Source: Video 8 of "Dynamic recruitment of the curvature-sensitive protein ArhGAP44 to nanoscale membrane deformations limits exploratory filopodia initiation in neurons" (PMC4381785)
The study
The authors culture primary rat hippocampal neurons, change the levels of ArhGAP44 (a protein that can switch off the small GTPases Rac1 and Cdc42) or of the GTPases themselves, and film dendrites live to follow their thin protrusions (filopodia) and "nodes", their term for thickened regions of the dendritic shaft.

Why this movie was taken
It is one of two example movies of Rac1 overexpression. The neuron was transfected with wild-type human Rac1 at 11 days in vitro and imaged 24 h later on a spinning disc confocal microscope. Single grayscale panel showing a short stretch of dendrite; bright signal is fluorescence from the transfected neuron (the caption does not say whether it is tagged Rac1 or a co-expressed marker). One frame every 60 s, 9 frames, clock printed from 0 to 8 min. Scale bar 2 µm. No control is shown in this movie.

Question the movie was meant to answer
How do the dendritic shaft and its protrusions behave over several minutes in a neuron overexpressing Rac1?

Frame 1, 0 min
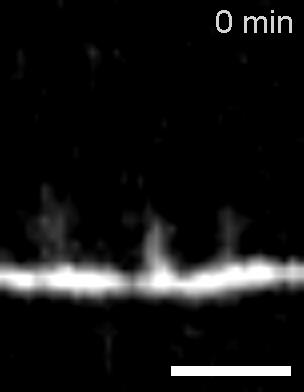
This stretch of dendrite belongs to a young hippocampal neuron, an age at which shafts send out filopodia, thin actin-based protrusions that sample the surroundings and can, in other work, become spines. Actin assembly under the membrane powers them. Rac1, when GTP-bound, drives branched actin through the WAVE complex and Arp2/3; exchange factors load it with GTP, and GAPs such as ArhGAP44 switch it off. The extra Rac1 here is wild type, so it still needs activation, but the larger pool may outrun local GAPs. The experiment asks whether that makes the shaft and its protrusions more restless.

At the start the dendrite already carries three protrusions on one side, each roughly 1 µm long. The middle one rises from a broad, bright base and tapers, as if continuous with a swelling of the shaft. Its neighbours are much fainter, so they hold less labelled volume or lie partly out of focus; the widest has a ragged, fan-like outline, which could be a small branched-actin sheet or several overlapping filopodia. The shaft alternates thicker stretches with narrow, dimmer necks, possible nodes, though its near-saturated signal hides internal differences. One frame cannot show which structures are stable, or attribute any to Rac1.

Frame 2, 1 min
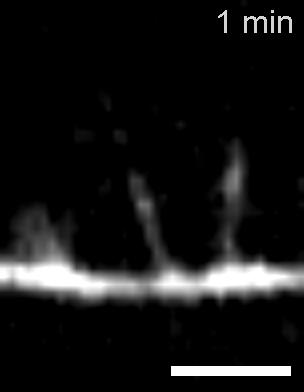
The dendrite is extending its protrusions in two ways at once: two filopodia lengthen while the fan spreads sideways. In one minute the middle protrusion lengthens from about 0.9 to 1.7 µm, tilts, and exchanges its broad, bright base for a slender stalk. The protrusion beyond it grows from about 0.9 to 2.1 µm and brightens, with a swelling in its outer half. A net gain near 1 µm/min fits actin assembling at the tip faster than the network flows back or disassembles, though swinging into the focal plane could account for some of the added length and brightness. In other neurons dendritic filopodia contain Arp2/3-branched, mixed-polarity actin rather than the tight parallel bundles of ordinary filopodia (PMC9998662), so a filopodium and a sheet may be closely related here.

The fan-like protrusion gains no height, its faint highest point even dropping, but its base more than doubles in width to about 0.9 µm, its signal rises by about half, and it merges with a thickened shaft. The neighbouring shaft toward the middle filopodium becomes thinner and dimmer, so cytoplasm may have shifted locally, as expected if nodes are labile. Neighbouring sites thus protrude in different directions, suggesting local control of actin. Excess Rac1 could promote this, but that link remains a guess.

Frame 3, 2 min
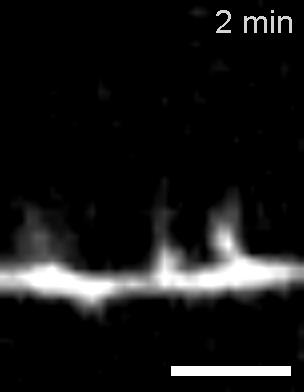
The dendrite now pulls back the filopodia it had just extended and gathers material at their bases. The far one shortens from about 2 to 1.2 µm and widens, and its brightest swelling now sits just above the shaft instead of in the outer half. Probably tip assembly slowed while rearward flow and disassembly continued, drawing cytoplasm inward; a fresh basal swelling, or tilting out of focus, could look similar. The middle filopodium swings upright and loses a little visible length. Its outer part dims to a thread while its base thickens and gains a side bulge, as branched actin downstream of Rac1 could produce, though actin itself is not seen.

The shaft also bulges on its opposite face, putting out a short point of about 0.3 µm beside the thickened stretch, and the neck between the two filopodia fills in. The fan stays faint and similar in height. The previous minute's growth was thus transient, and whether Rac1 caused this turnover remains untested here.

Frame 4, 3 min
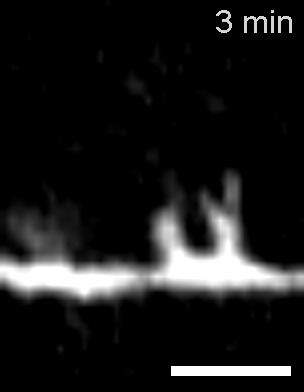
The dendrite has built a single thick node beneath its two active filopodia, and both are filling again. Shaft that was narrow between them is now broad and near-saturated, while the shaft beyond the far filopodium narrows and dims by about a fifth. On the other side only the short neck beside the middle filopodium thins slightly; the shaft further toward the fan thickens. Cytoplasm may have moved into the node from beyond the far filopodium, probably shaped by cortical actin assembly or contraction. Local transfer cannot be the whole story, because total signal in this stretch rises by about a fifth, mostly in the protrusions. Inflow from outside the stretch, or protrusions tilting into focus, must add to it.

From this base, the middle filopodium thickens into a blunt column about 0.9 µm tall, where a minute ago only its lowest 0.4-0.5 µm was bright; a faint thread still extends beyond it. The far one regains about 0.3 µm and now shows two arms. Branched actin could seed a second arm, but the earlier shoulder there suggests two overlapping filopodia may simply have separated. The basal thickening seen at 2 min was therefore not the start of complete retraction.

The point on the shaft's opposite face has largely withdrawn, so it was short-lived, while the fan brightens but stays faint and ragged.

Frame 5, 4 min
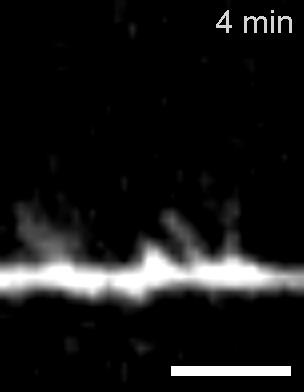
The dendrite is dismantling the node it had just built, and the filopodia on it are losing volume. The shaft pinches between the middle filopodium and its neighbours, while the former neck on the other side fills and bulges on the opposite face. That neck was therefore no fixed constriction; cytoplasm probably redistributed as cortical actin tension changed, though a focus shift could add to this.

The middle filopodium collapses from a column about 0.9 µm tall to a triangular stub of roughly 0.5 µm, so its refilling lasted under a minute. The two arms beyond it now rise from bases about 0.5 µm apart: one leans over as a faint rod about 1 µm long, the other dims to a short stalk with a ghostly upper part. Separate bases favour two overlapping filopodia over one branched bundle, but with one-minute gaps the leaning rod's identity is uncertain. The fan changes little. Disassembly and rearward flow probably now outpace tip assembly; Rac1's contribution remains untested.

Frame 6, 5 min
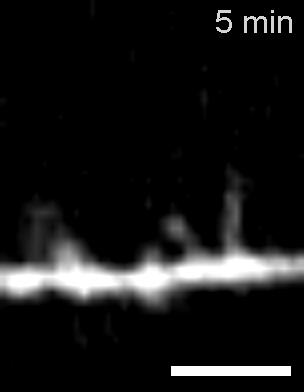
The dendrite re-extends one filopodium while its neighbours shrink, so assembly and disassembly are set site by site. The far upright filopodium, a short stalk with a ghostly top a minute ago, is now a continuous column about 1 µm tall with a faint tip reaching roughly 1.4 µm. Renewed tip assembly, with cytoplasm refilling the shaft, probably explains this; the earlier ghostly top suggests that part of the gain is refilling or refocusing. The general shift toward disassembly inferred at 4 min therefore did not last here.

The leaning filopodium shortens slightly and gathers its volume into a rounded end on a dim stalk. That looks spine-like, but one frame cannot establish maturation. The middle filopodium sinks to a faint stub of about 0.3 µm over a compact node pinched on both sides, with a bulge opposite.

The fan finally changes, resolving into a faint upright veil and a brighter stub. This favours overlapping protrusions, although a remodelling actin sheet remains possible.

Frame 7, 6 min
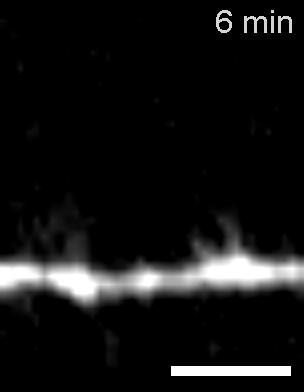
The dendrite draws back nearly all its protrusions together and empties its middle node, while the shaft beneath the far pair thickens only slightly. The far filopodium, which had re-extended a minute ago, shortens from about 1.4 to 0.7 µm and bends at its tip, so this regrowth did not last beyond one frame. Tip assembly has probably fallen behind rearward flow and disassembly, though bending out of focus could hide some length.

The leaning filopodium loses its rounded end and is left as a tapered stub under 0.5 µm, so its spine-like shape was transient rather than maturation. The shaft under these two forms one continuous broad node, but it is only about 0.05 µm thicker than before. The retreating filopodia could have supplied that much.

The middle node loses about a third of its shaft signal together with its bulge opposite, and the shaft on both sides dims, leaving almost no trace of the middle filopodium. The far node gains much less than the middle one loses, so most of that cytoplasm either left the stretch or moved out of focus. The fan's brighter stub fades to a pale column, its signal roughly halving, while the shaft below it bulges on the opposite face. The shaft outline stays as sharp as before, which argues against a general loss of focus, but protrusions lying above or below it could still have tilted away.

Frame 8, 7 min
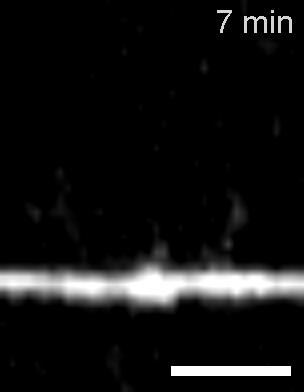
The dendrite shifts shaft volume into the middle node from both sides, while protrusions along the whole stretch nearly disappear. The middle node, small and isolated a minute ago, gains about two thirds in shaft signal, becomes the thickest part of the shaft and bulges on both faces. Over the same minute the shaft under the fan and the far node lose about a fifth and an eighth of theirs, and total shaft signal stays level. That balance fits local cytoplasmic flow, probably steered by cortical actin tension, although saturation makes the budget rough. The bulge below the fan also flattens.

The whole shaft straightens and moves roughly 0.1 µm toward its less protrusive face, so the dendrite or the stage shifted too. Its outline stays sharp, but a small tilt could take protrusions out of the focal plane, so their near-loss may be partly apparent.

A faint stub about 0.5 µm tall, with a thread above it, rises from the middle node. It stands within about 0.1 µm of where the middle filopodium's stub was at 5 min, and at its 0 min position, which favours refilling or regrowth at the same site over a new one.

The far filopodium breaks into a basal bead and a dim outer swelling reaching about 1.3 µm. Its shortening at 6 min may therefore have been partly bending out of focus; the gaps suggest a stalk too thin or too defocused to see, not necessarily severing. The leaning filopodium and the fan's column nearly vanish.

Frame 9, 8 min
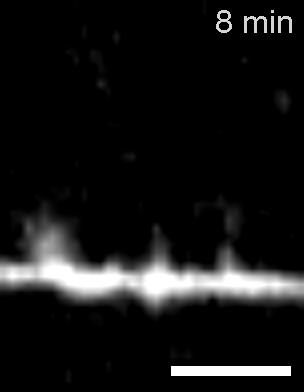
The dendrite rebuilds protrusions at the same three regions where it began, so these sites stay competent while individual protrusions come and go. The middle and far ones stand within about 0.1 µm of their 0 min positions. The fan, nearly gone a minute ago, returns as its brightest form in the movie, a continuous cone about 0.7 µm tall and 1 µm wide at its base, with faint spikes at its outer edge. The shaft beneath it thickens as it bows toward the fan, and the stretch just beside it, toward the middle site, fills into a thick segment. Branched actin, which Rac1 can drive through Arp2/3, could raise a sheet with filopodia at its rim, and a continuous cone fits that reading better than separate stubs did, although overlapping protrusions remain possible.

The middle stub becomes a tapered spike about 0.7 µm tall, continuous with a now more compact node that also points outward on the opposite face. The far filopodium's basal bead is now a short cone rooted in the shaft, while its outer swelling stays faint and separate.

The shaft shifts back toward its protrusive face beneath the fan as these protrusions return, so tilting into focus may add to the simultaneous gains. The movie shows minute-scale remodelling of shaft and protrusions, but cannot assign it to Rac1.

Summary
Filopodia extend when actin assembly at their tips outpaces rearward flow and disassembly. Active Rac1 promotes branched actin, which dendritic filopodia contain in other neurons (PMC9998662), and the shaft supplies membrane and cytoplasm. Neither actin nor Rac1 activity is visible here, so these mechanisms come from other work.

The dendrite began with three protrusions about 1 µm long. Between 0 and 1 min two of them lengthened to 1.7-2.1 µm while the fan spread sideways, and by 2 min the far one had shortened while material gathered at both bases. At 3 min a thick node joined the two active sites, both filopodia refilled, and total signal in the stretch rose by about a fifth. By 4 min the node had pinched apart, the middle filopodium was a stub and a separate leaning filopodium was clear. The far filopodium re-extended at 5 min. At 6 min most protrusions were reduced and the middle node lost about a third of its shaft signal, with only slight thickening beneath the far pair. The middle node refilled at 7 min as the shaft on both sides dimmed, and at 8 min protrusions again stood at all three original regions. Many gains and losses reversed by the next frame, so true turnover may be faster than the one-minute sampling.

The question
Partly answered. In this Rac1-overexpressing neuron, the shaft continually shifts its thick and thin stretches, and its protrusions extend, bend, shrink and return within one or two minutes. Frames 0-2 min show extension then shortening at the far site, 3-4 the node forming and splitting, 5-6 a second cycle, and 6-8 near-loss then recovery. Neither nodes nor individual filopodia are stable, though protrusive regions persist.

The study's other example movies put this in context. A marker-only neuron filmed at the same interval, chosen to show a stable protrusion, keeps it at 1.7-1.9 µm for over 40 min, and its picture changes by about 12% per minute against about 41% here. A second marker-only example, chosen to show node formation, changes by about 20%, and the other Rac1 example by about 34%. More restlessness with Rac1 is therefore plausible, but these are single selected examples with different display contrast, and nodes form without added Rac1. Filopodia of EGFP-only hippocampal neurons, younger than these, also protrude repeatedly (PMC3788765). This movie alone cannot show that Rac1 is the cause.

One-minute sampling may miss events and blur identities, and near-saturation hides shaft detail. The shaft outline stays equally sharp throughout, so it does not leave focus, but protrusions may tilt in and out of the plane, especially at 6-8 min when the whole shaft shifts and straightens.

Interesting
1. Protrusive sites outlast their protrusions. The three regions active at 0 min are active at 8 min, the middle and far ones within about 0.1 µm, despite near-loss at 6-7 min. Local membrane scaffolds, adhesion, presynaptic contact or persistent actin patches could mark them. Moderate confidence; tilting out of focus could imitate loss and return. Test with faster z-stacks, a membrane marker, an F-actin marker and a presynaptic label.

2. The dendrite protrudes unequally from its two faces. Longer protrusions arise from one face, while the other makes only short points or bulges, sometimes opposite the middle site (4, 5, 8 min). This could reflect a local cue or polarised Rac1 activity. Low to moderate confidence, given one short stretch and one focal plane. Test with volumetric imaging and a Rac1 FRET sensor.

3. Nodes may trade volume along the shaft more than with filopodia. From 6 to 7 min the middle node gains about two thirds while flanking shaft dims and the shaft total stays level. At 3 min node and filopodia fill together while total signal rises, so protrusions were not filled just by draining the local shaft. Low confidence, because saturation and focus limit the budget. Test by photoactivating a cytosolic marker in one node, with an actin label, and by inhibiting myosin II or Arp2/3.

